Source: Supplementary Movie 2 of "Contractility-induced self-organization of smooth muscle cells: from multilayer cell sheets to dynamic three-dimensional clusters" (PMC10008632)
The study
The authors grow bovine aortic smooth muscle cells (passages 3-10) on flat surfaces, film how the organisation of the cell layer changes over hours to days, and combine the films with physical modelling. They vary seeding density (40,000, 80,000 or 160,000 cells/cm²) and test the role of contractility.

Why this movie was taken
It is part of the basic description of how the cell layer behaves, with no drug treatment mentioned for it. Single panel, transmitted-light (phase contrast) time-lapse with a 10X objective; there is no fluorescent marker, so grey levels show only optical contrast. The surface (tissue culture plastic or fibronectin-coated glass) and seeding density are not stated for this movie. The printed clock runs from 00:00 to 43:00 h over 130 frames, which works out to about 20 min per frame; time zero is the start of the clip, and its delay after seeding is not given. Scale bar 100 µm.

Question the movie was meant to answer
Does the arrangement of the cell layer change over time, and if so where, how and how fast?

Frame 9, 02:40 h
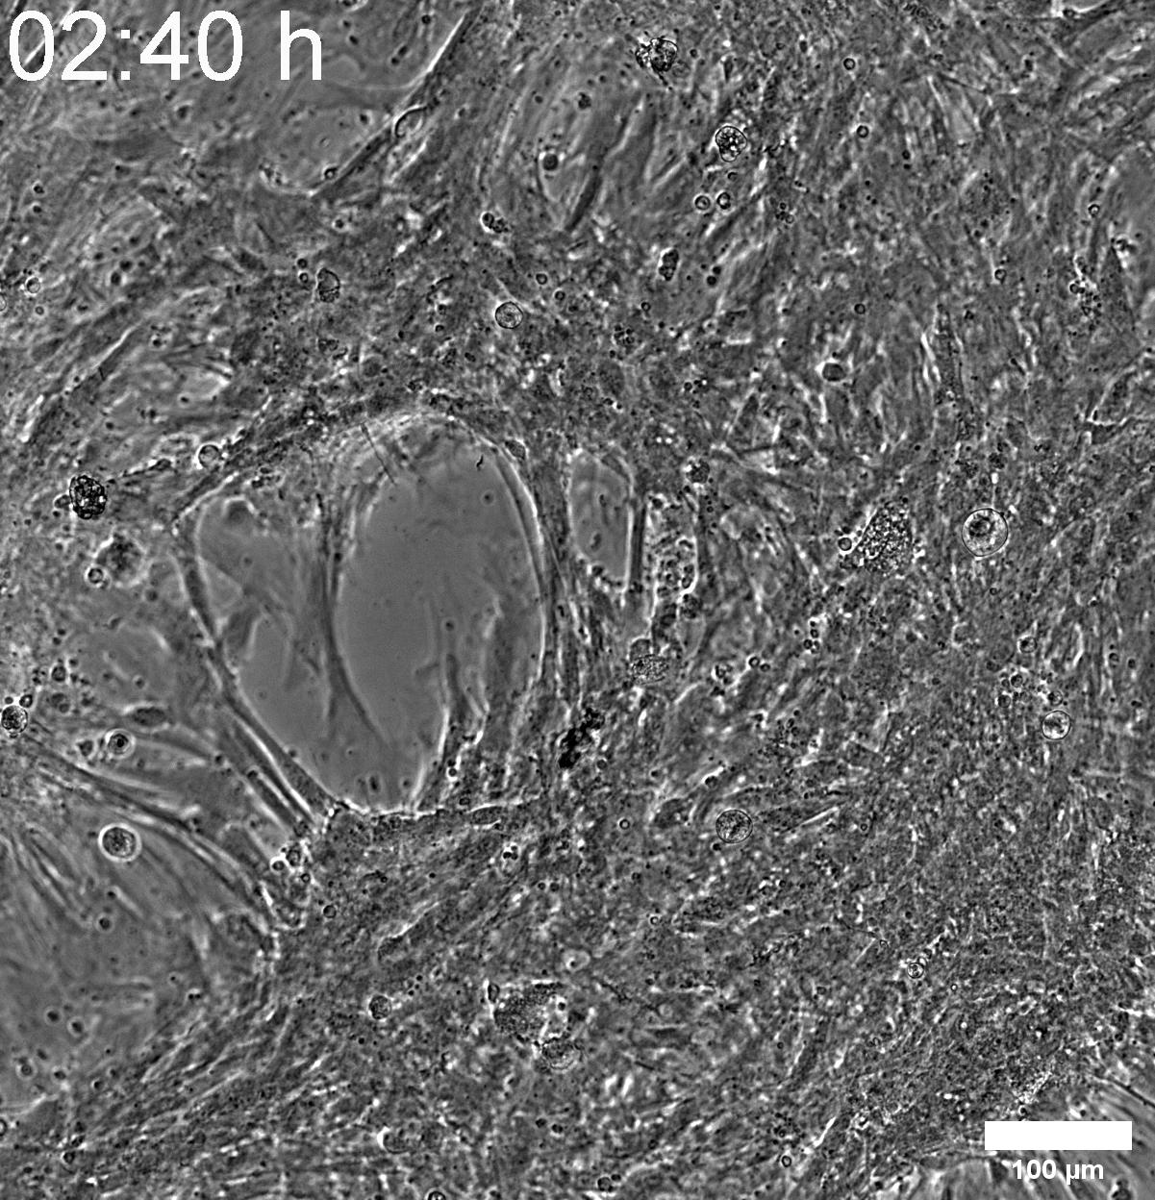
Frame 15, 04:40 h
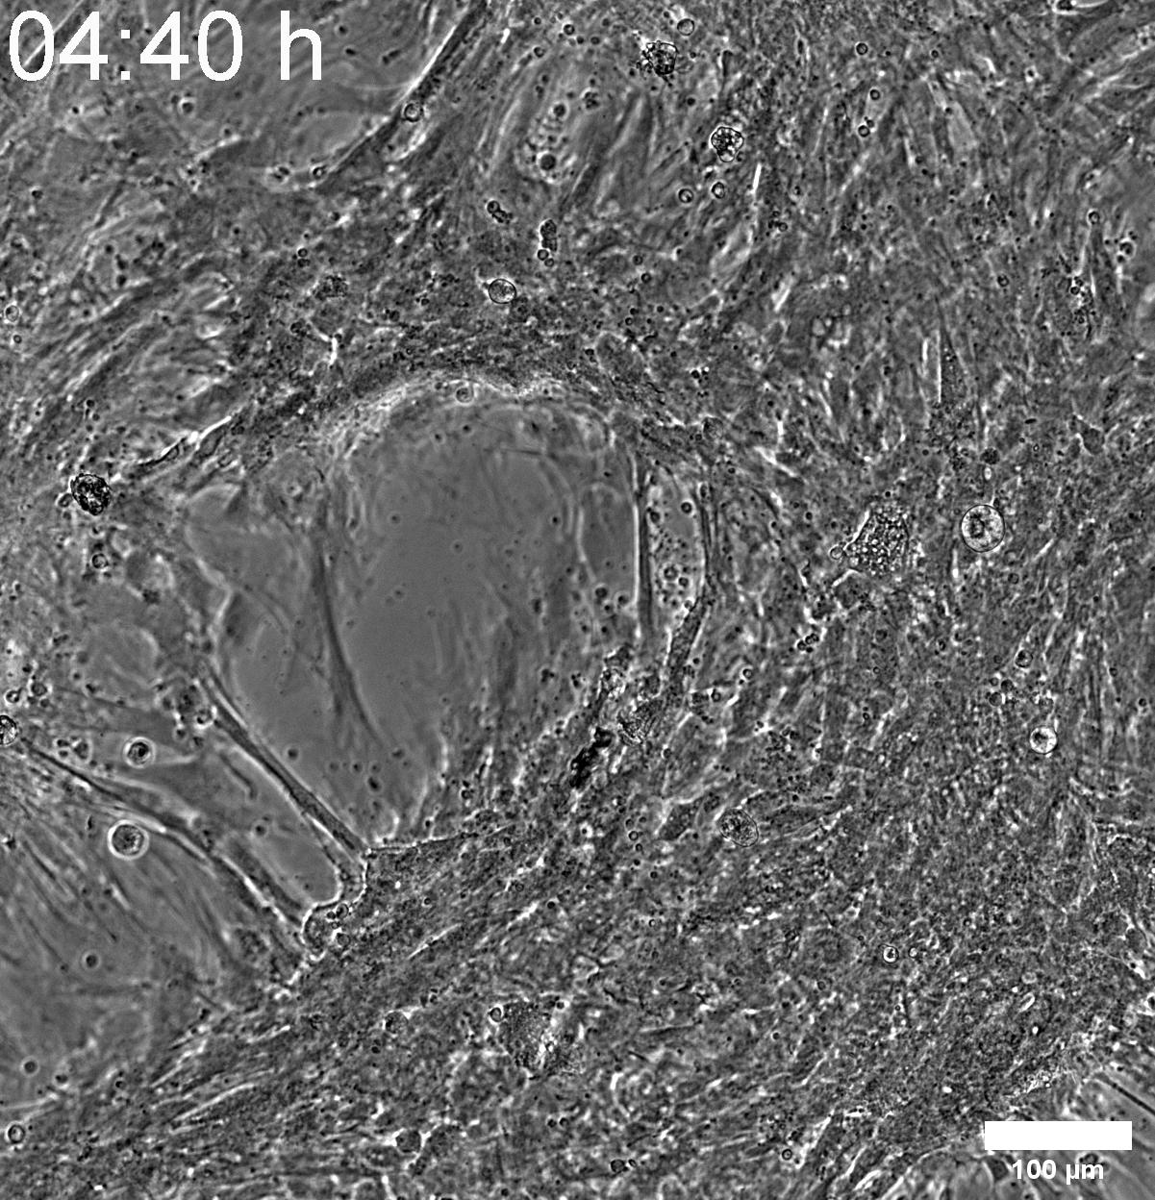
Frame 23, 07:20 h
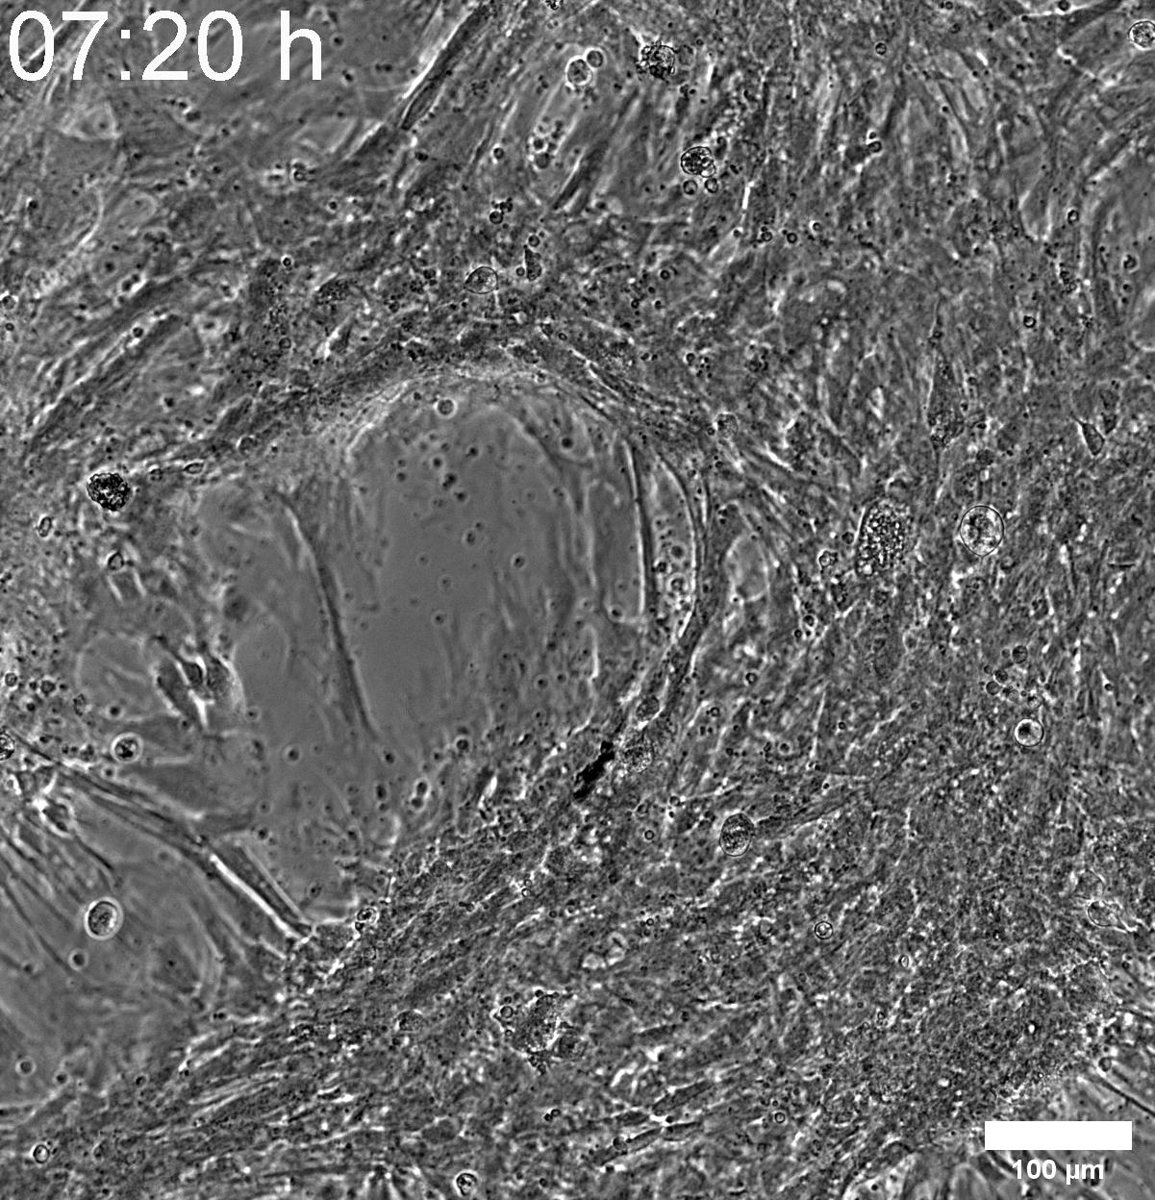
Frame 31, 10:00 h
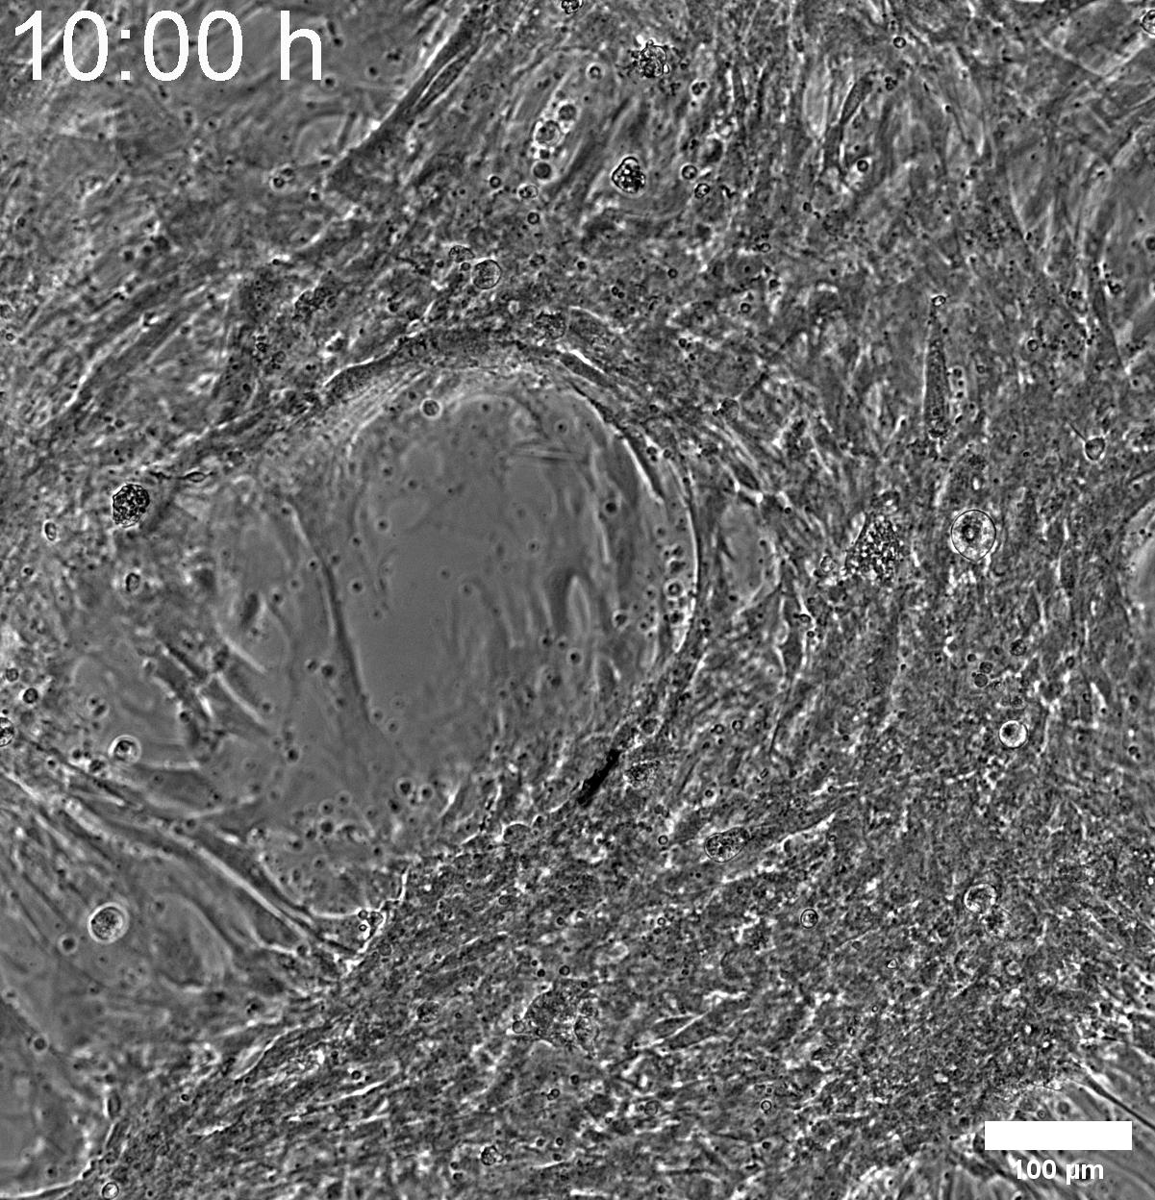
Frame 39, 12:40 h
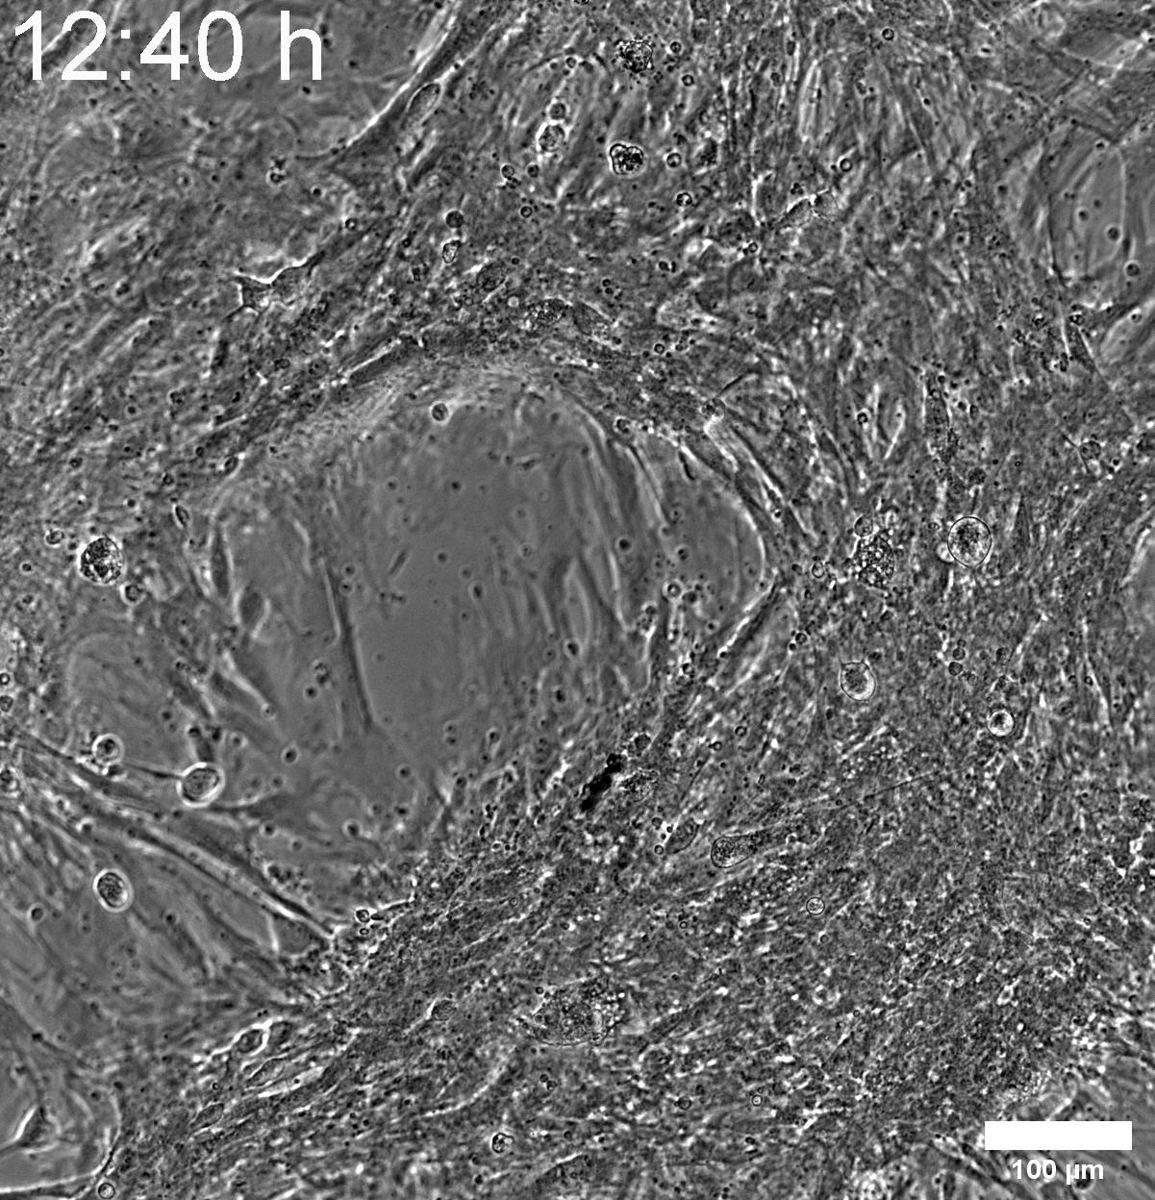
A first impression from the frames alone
Two failure modes: early tears leave thin spread cells behind, late ruptures leave mostly bare surface. Seen: thin spread cells already lie in the first hole by 02:20-02:40, within about an hour of opening. The territories cleared at 39:00 and 40:20-40:40 are mostly featureless, with few cells or threads. Inference: the early tear may split the tissue between an upper sheet and a basal layer, whereas the late ones may peel the whole tissue off the surface. A transition from cohesive to adhesive failure would mean that bonding between layers or to the surface changes with time, which a single balance of tension and adhesion does not capture.

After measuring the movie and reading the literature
No clear switch in how the sheet tears
In the one film measured closely, all three tears in a muscle cell sheet left both cells and seemingly bare surface, and only one of the two late tears was clearly barer than the early hole.

A contractile sheet can tear within itself, leaving cells behind, or peel from its surface, leaving it bare. The first reader proposed that this smooth muscle sheet switches from the first to the second. Deciding that needs depth imaging, lineage tracks and counts over many tears, none possible here. What follows is texture and movement in three tears of one film, plus a check in another.

The early half of the observation holds. Flat cells lie in the first hole soon after it opens. Over frames 9-12 two floor patches move at most 0.4 um per frame while the rims retract about 2-5 um. The sheet drew away from these cells. Other early structures are threads spanning the gap, mostly gone by frame 9.

The contrast with late tears holds for only one of two. I measured how much newly cleared tissue was as featureless as the emptiest surface. The first hole reaches 39% at frame 9. The left limb is 25% in its first frame and 41% three frames later. The bridge is 51%, then 63%. Thresholds change the values but keep the limb at or below the hole. Against me, frames 6-8 of the hole are only 0-18% featureless, below both late tears; I treat those frames as mid-opening. The late sites also began differently: the limb was strands over thin cells, and thin cells beside the bridge were swept away with it.

Movie 1, the only other film that can test order, does not show barer late tears: 41% and 44% in the earlier ones, 21% in the last, with a smaller gap under a stricter threshold (27%, 30%, 22%). Movie 8 is mixed but cannot test order.

My reading is mixed failure in each tear, with site and history setting the proportions. The mixture is seen in three of three measured tears; its cause is inferred, and phase contrast cannot separate bare surface from very thin lamella.

The paper already says early holes may be covered by strained cells that tear off, that dense sheets are multilayered, and that aggregates later leave the substrate (Fig. S4). It does not measure remnants in what I read; Fig. 6 was read by caption only. Stacked myoblast layers can move past one another, so between-layer sliding is plausible but untested.

Fig. 2a visually matches frames 1, 6, 7, 8 and 17 but at 5-minute spacing, as Methods state for hole experiments; the printed clock implies 20. If the figure is right, the film spans under 11 hours.

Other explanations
1. Time-dependent cohesive-to-adhesive transition (first reader), about 15%. For: bridge 0.51-0.63, and early-hole frames 6-8 at 0-0.18. Against: limb 0.25-0.41 overlaps hole 0.39; Movie 1.
2. Early floor structures are all stretched spanning cells, about 12%. For: the paper says so for early stages and threads are seen at frames 6-8. Against: broad flat cells persist unmoved after frame 9.
3. First floor cells crawled in from the rim, about 3%. Against: present within 2-4 frames of opening and nearly stationary. Not lineage-tracked.
4. Unequal fields: late regions touch frame edges and merge with older holes and so look emptier. For: without erosion the bridge at frame 124 is 0.37-0.41, near the hole. Against: eroded it is 0.63. Can combine with any of the above.
5. Featureless areas carry very thin lamellae: cannot be excluded; would weaken every 'bare' statement, early and late.
About 10% is left undetermined.

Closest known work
Nearest: PMC10008632 (source, opened): the same movie; separates hole opening (fracture) from tear-off and notes cells over early holes. What is left as new: only the descriptive measure of mixed remnants and their stationarity, in 3 tears and 1 hole, plus the clock mismatch.
PMC10019763 (Crisscross multilayering, opened by keyword): stacked myoblast layers move past one another over secreted matrix; differs in having no tearing or remnant measure.
PMC7675984 (clots, cohesive versus adhesive failure) and PMC13274700 (fibroblast sheets contracting on detachment): search openings only, not opened. Douezan and Brochard-Wyart 2012 is named by a reviewer; not opened.

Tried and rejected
Frames 6-7 of the first hole give zero featureless surface; not used as end point because the hole is mid-opening, though it goes against my reading. Right edge at frame 121 gave 0-0.02 in a 5,000-9,000 px margin, edge-dominated. The upper-right hole at frame 67 was mislocated by the detector (0.05-0.07, centre about x 765, y 459), so no intermediate-time point exists. Movie 8's early region was too small (539 px) and threshold-dependent. In Movie 1 the noise-floor threshold narrows the difference (0.27, 0.30, 0.22) and one continuing clearing, frames 31-32, gave 0.38 or 0.16 by threshold, so I do not claim a proven reversal. Control intervals gave 0-776 px of clearing. Four searches found no report of early/late failure modes in cell sheets.

